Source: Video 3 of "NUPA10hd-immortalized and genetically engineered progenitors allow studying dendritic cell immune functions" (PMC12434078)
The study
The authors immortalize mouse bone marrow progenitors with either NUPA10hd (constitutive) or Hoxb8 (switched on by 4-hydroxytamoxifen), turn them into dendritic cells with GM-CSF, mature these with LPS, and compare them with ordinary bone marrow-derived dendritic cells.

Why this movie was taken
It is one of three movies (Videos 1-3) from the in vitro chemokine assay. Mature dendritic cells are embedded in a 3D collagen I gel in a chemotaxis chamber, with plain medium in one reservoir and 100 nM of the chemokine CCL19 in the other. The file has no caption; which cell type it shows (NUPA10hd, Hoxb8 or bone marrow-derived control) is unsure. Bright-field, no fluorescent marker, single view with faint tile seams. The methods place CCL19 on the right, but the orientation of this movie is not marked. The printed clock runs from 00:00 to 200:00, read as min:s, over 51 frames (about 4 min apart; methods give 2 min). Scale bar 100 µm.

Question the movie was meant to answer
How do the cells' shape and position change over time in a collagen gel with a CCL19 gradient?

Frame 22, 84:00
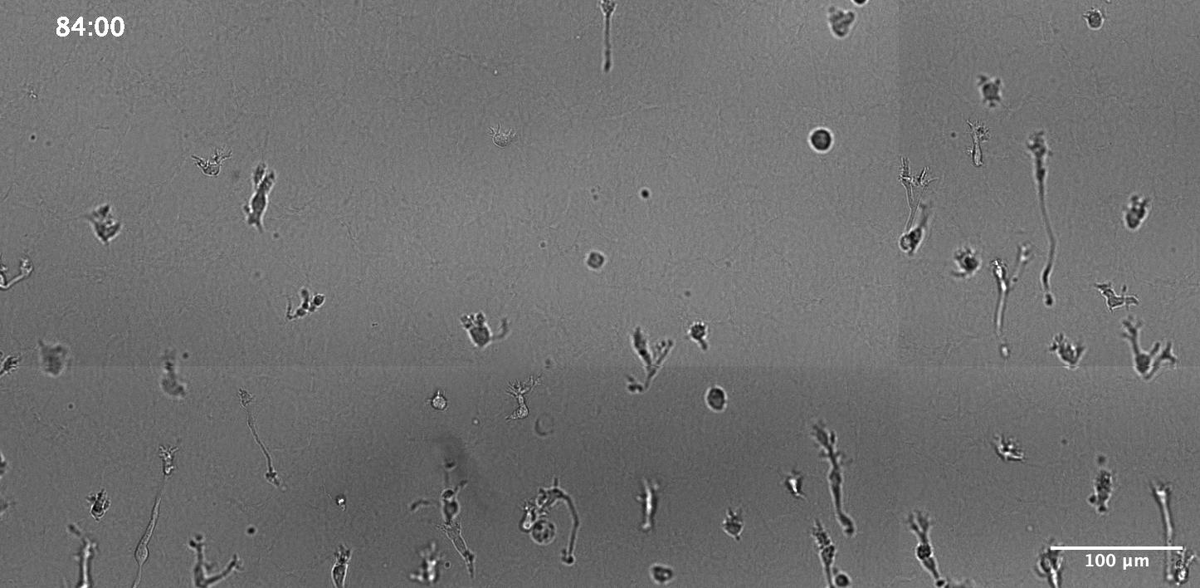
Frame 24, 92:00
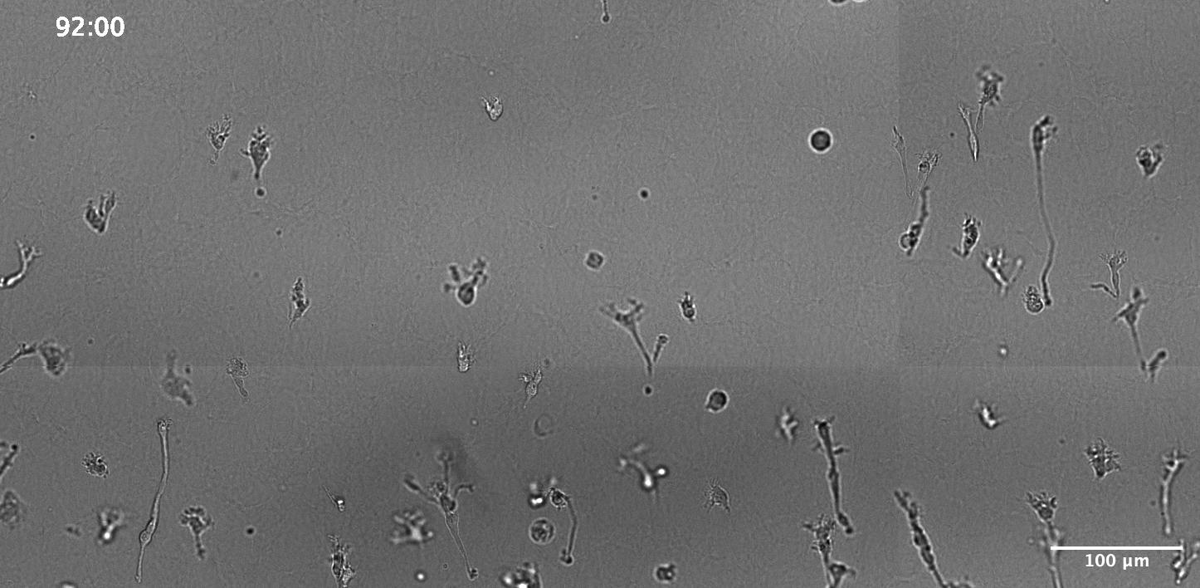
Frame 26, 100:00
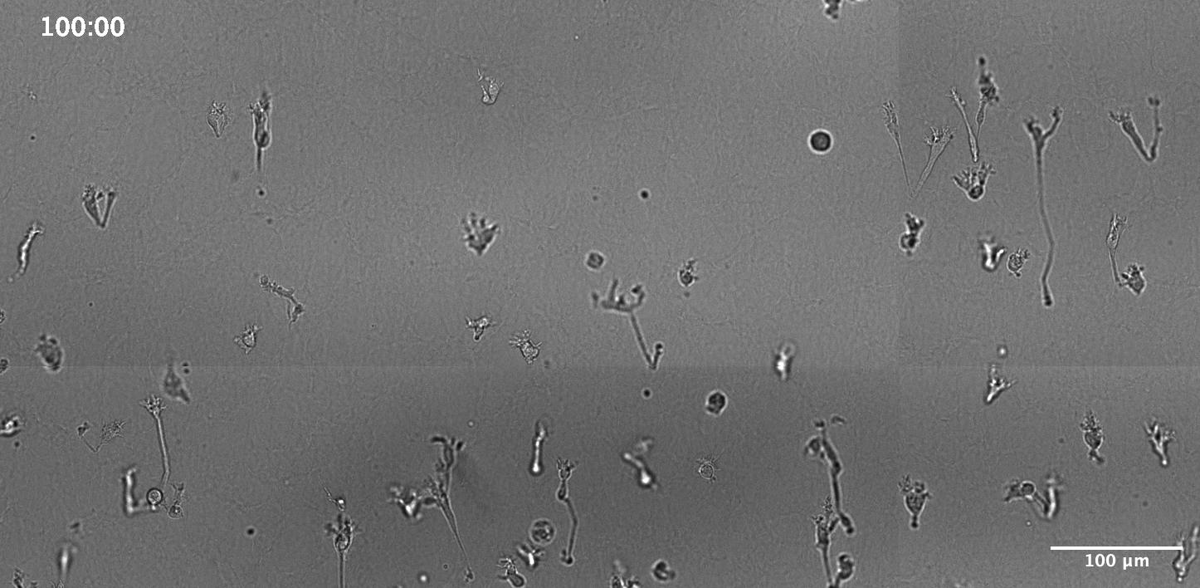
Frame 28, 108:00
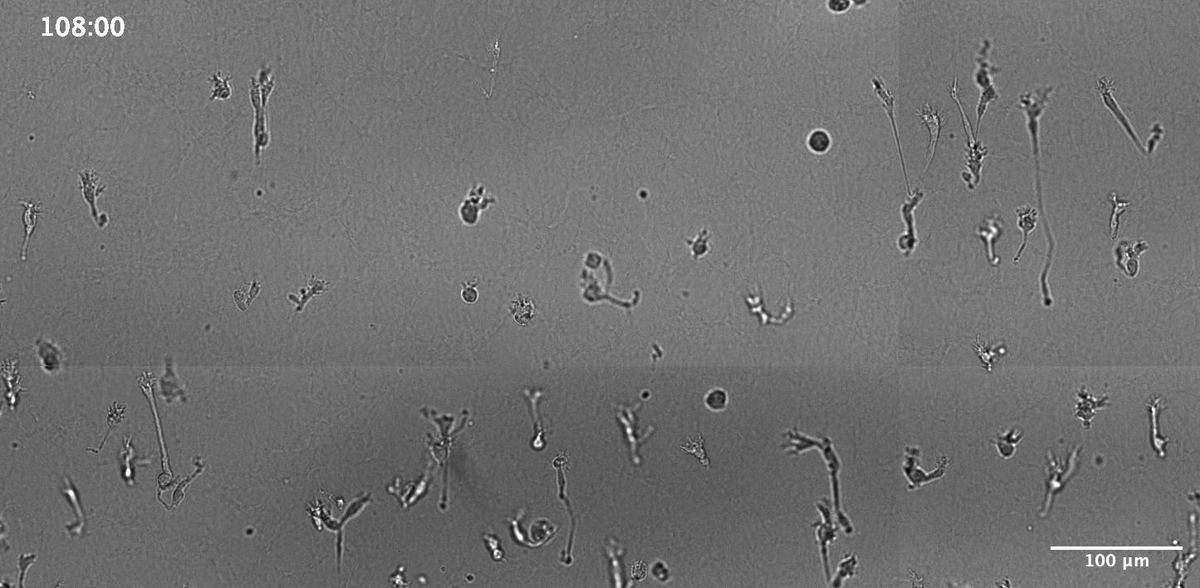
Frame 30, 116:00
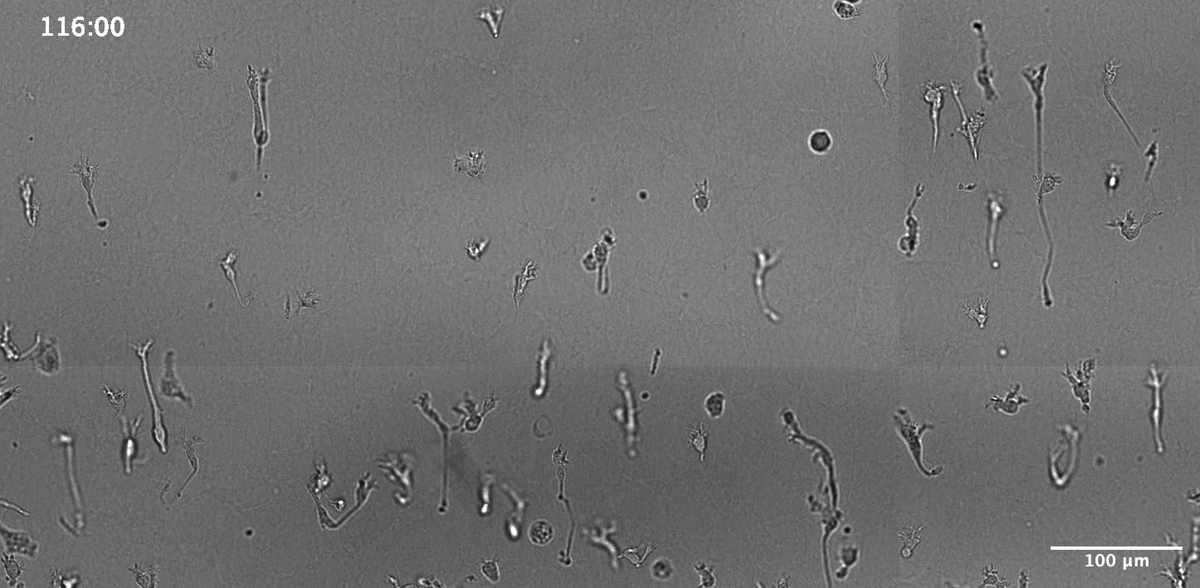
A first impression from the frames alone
The base of a V stays fixed until one arm is lost, whereas a stem below a fork can retract at any time. Seen: the far-right V keeps its base from 84:00, loses its stub by 96:00, and only then brings in its rear by 100:00. The V at 176:00-200:00 holds its base while the right arm shrinks to a stub. By contrast, Y-shaped cells at 116:00 and 124:00 withdraw their stems and keep both arms. Inference: two arms passing either side of a fibre would hang the cell on that fibre at the fork. A stem could shorten up to the fork, but the fork itself could not pass. This would reconcile the notes' two apparently conflicting orders of branch choice and rear release without separate molecular programmes. The stub of the losing arm sometimes sits where the rear knob later appears, so some rear knobs may be failed fronts.

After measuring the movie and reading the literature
Forked cells stay hooked until one arm goes
When a migrating dendritic cell splits into two long arms in a collagen gel, the point where the arms meet stays put and the gel behind it is pulled slightly forward, as if the cell were hooked over a strand, and in every case where the order could be seen (18 of 18) an arm was withdrawn before that point moved on.

What is missing first: the test that would settle the idea, seeing collagen inside the fork in 3D, cannot be run on this bright-field movie. The strand is inferred.

A dendritic cell climbing a chemokine gradient through collagen often sends out two arms. The first reader claimed that the base of the V stays put until one arm is lost, while a stem below a fork can be withdrawn at any time, and proposed that the cell is hung over a fibre.

Both named cells behave as described. I scored 33 two-armed cells by eye in three movies: an arm went while the base held in 18, the base held throughout in 7, the order was unresolved in 8, and the base never visibly went first. Scoring was unblinded. Automatic tracking agrees: forks with both arms above 15 µm jumped forward in 1 of 87 steps, short-armed forks on tall cells in 39 of 166. Shorter forks simply travel with the cell.

Stems do shorten up to the fork while both arms persist, in at least five clear cells. Two corrections: a base may stay as a rear long after an arm is lost, and one Y lost an arm before its stem. Straight tails are also still in about 60% of steps, so it is the order and the arm-length dependence that matter, not stillness.

Does the cell pull on the gel there? At V bases the gel is drawn forward by about 0.2 µm, in 14 of 17 measurable bases (random sites p=0.004); three went the other way. While held, the excess over height-matched straight tails is marginal (p=0.065). On release, gel at 8 of 9 V bases recoils, mean 0.33 µm, against -0.04 at random sites and 0.10 at 103 straight tails (p=0.007). Tails recoil slightly too, so adhesion or friction contributes; V sites were hand-picked. I put hooking at about 70%, adhesion at about 20%.

The source paper says only that deviating protrusions are retracted, and plots whole-cell tracks. The principle is known: neutrophil-like cells split by an obstacle pass when one front retracts, and dendritic cells entangle when extra protrusions persist. What I did not find in the papers read is a fork followed separately from its stem in free collagen, with its arm-length dependence and gel recoil. It is a new case of a known kind.

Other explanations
1. Adhesion or friction at the base (about 20%). For: straight tails stay fixed in about 60% of steps and recoil slightly; bases outlast arm loss. Against: recoil is larger at Vs; it does not predict fixation at the fork rather than the stem tip, nor the arm-length dependence. Needed test, not possible here: integrin block or matched adhesion imaging.
2. Confinement of each arm in its own pore, with no single strand (about 7%). Predicts the same order; bright-field cannot separate it.
3. Selection or geometry (about 3%): a fork must persist to be linked, and the base is naturally scored while it exists. Against: the same linking finds movement for short forks, rears and tips; link radius 40 px gives the same result. Arm length also goes with how long a fork has lasted, which is not matched.
Drift, focus and seams are excluded as main causes by checks. Overlap of cells at different depths contaminates automatic counts.

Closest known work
Nearest: PMC10150694 (opened): HL60 neutrophil-like cells in channels split round an oval obstacle and pass only when one front retracts. Same order and logic; engineered obstacle, other cell type.
PMC7265309 (opened): dendritic cells in pillars, junctions and collagen retract supernumerary protrusions through microtubules, Lfc and myosin; failure gives 'entanglement' and rupture. Same cell type and idea.
PMC12757058 (opened): macrophages and endothelial cells on hexagonal networks, competing arms, seesaw oscillations; adhesive cells on imposed junctions.
PMC12307229, PMC10497540 (search openings only): pore-opening actin; protrusions coiling round fibres.
Left as new, in what I read: fork point tracked apart from stem in free 3D collagen, its arm-length dependence, and gel pull and recoil at the base.

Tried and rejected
Searched for the refuting case, a fork advancing with both long arms kept: 1/87 pooled long-arm steps. Of the two main-movie jumps in a check, both (455,459) and (169,504) look like joins between neighbouring cells by eye; Video 2's (864,430) was not resolved. Contested cells followed longer give no clean counterexample, though (1096,260) rises slowly. Gel pull while held does not separate hook from adhesion (p=0.04, then p=0.065 height-matched). Recoil had no control at first; a check added it, and it favours Vs but shows that straight tails recoil as well. No fibre is visible. The claim that no separate molecular programmes are needed cannot be tested here.

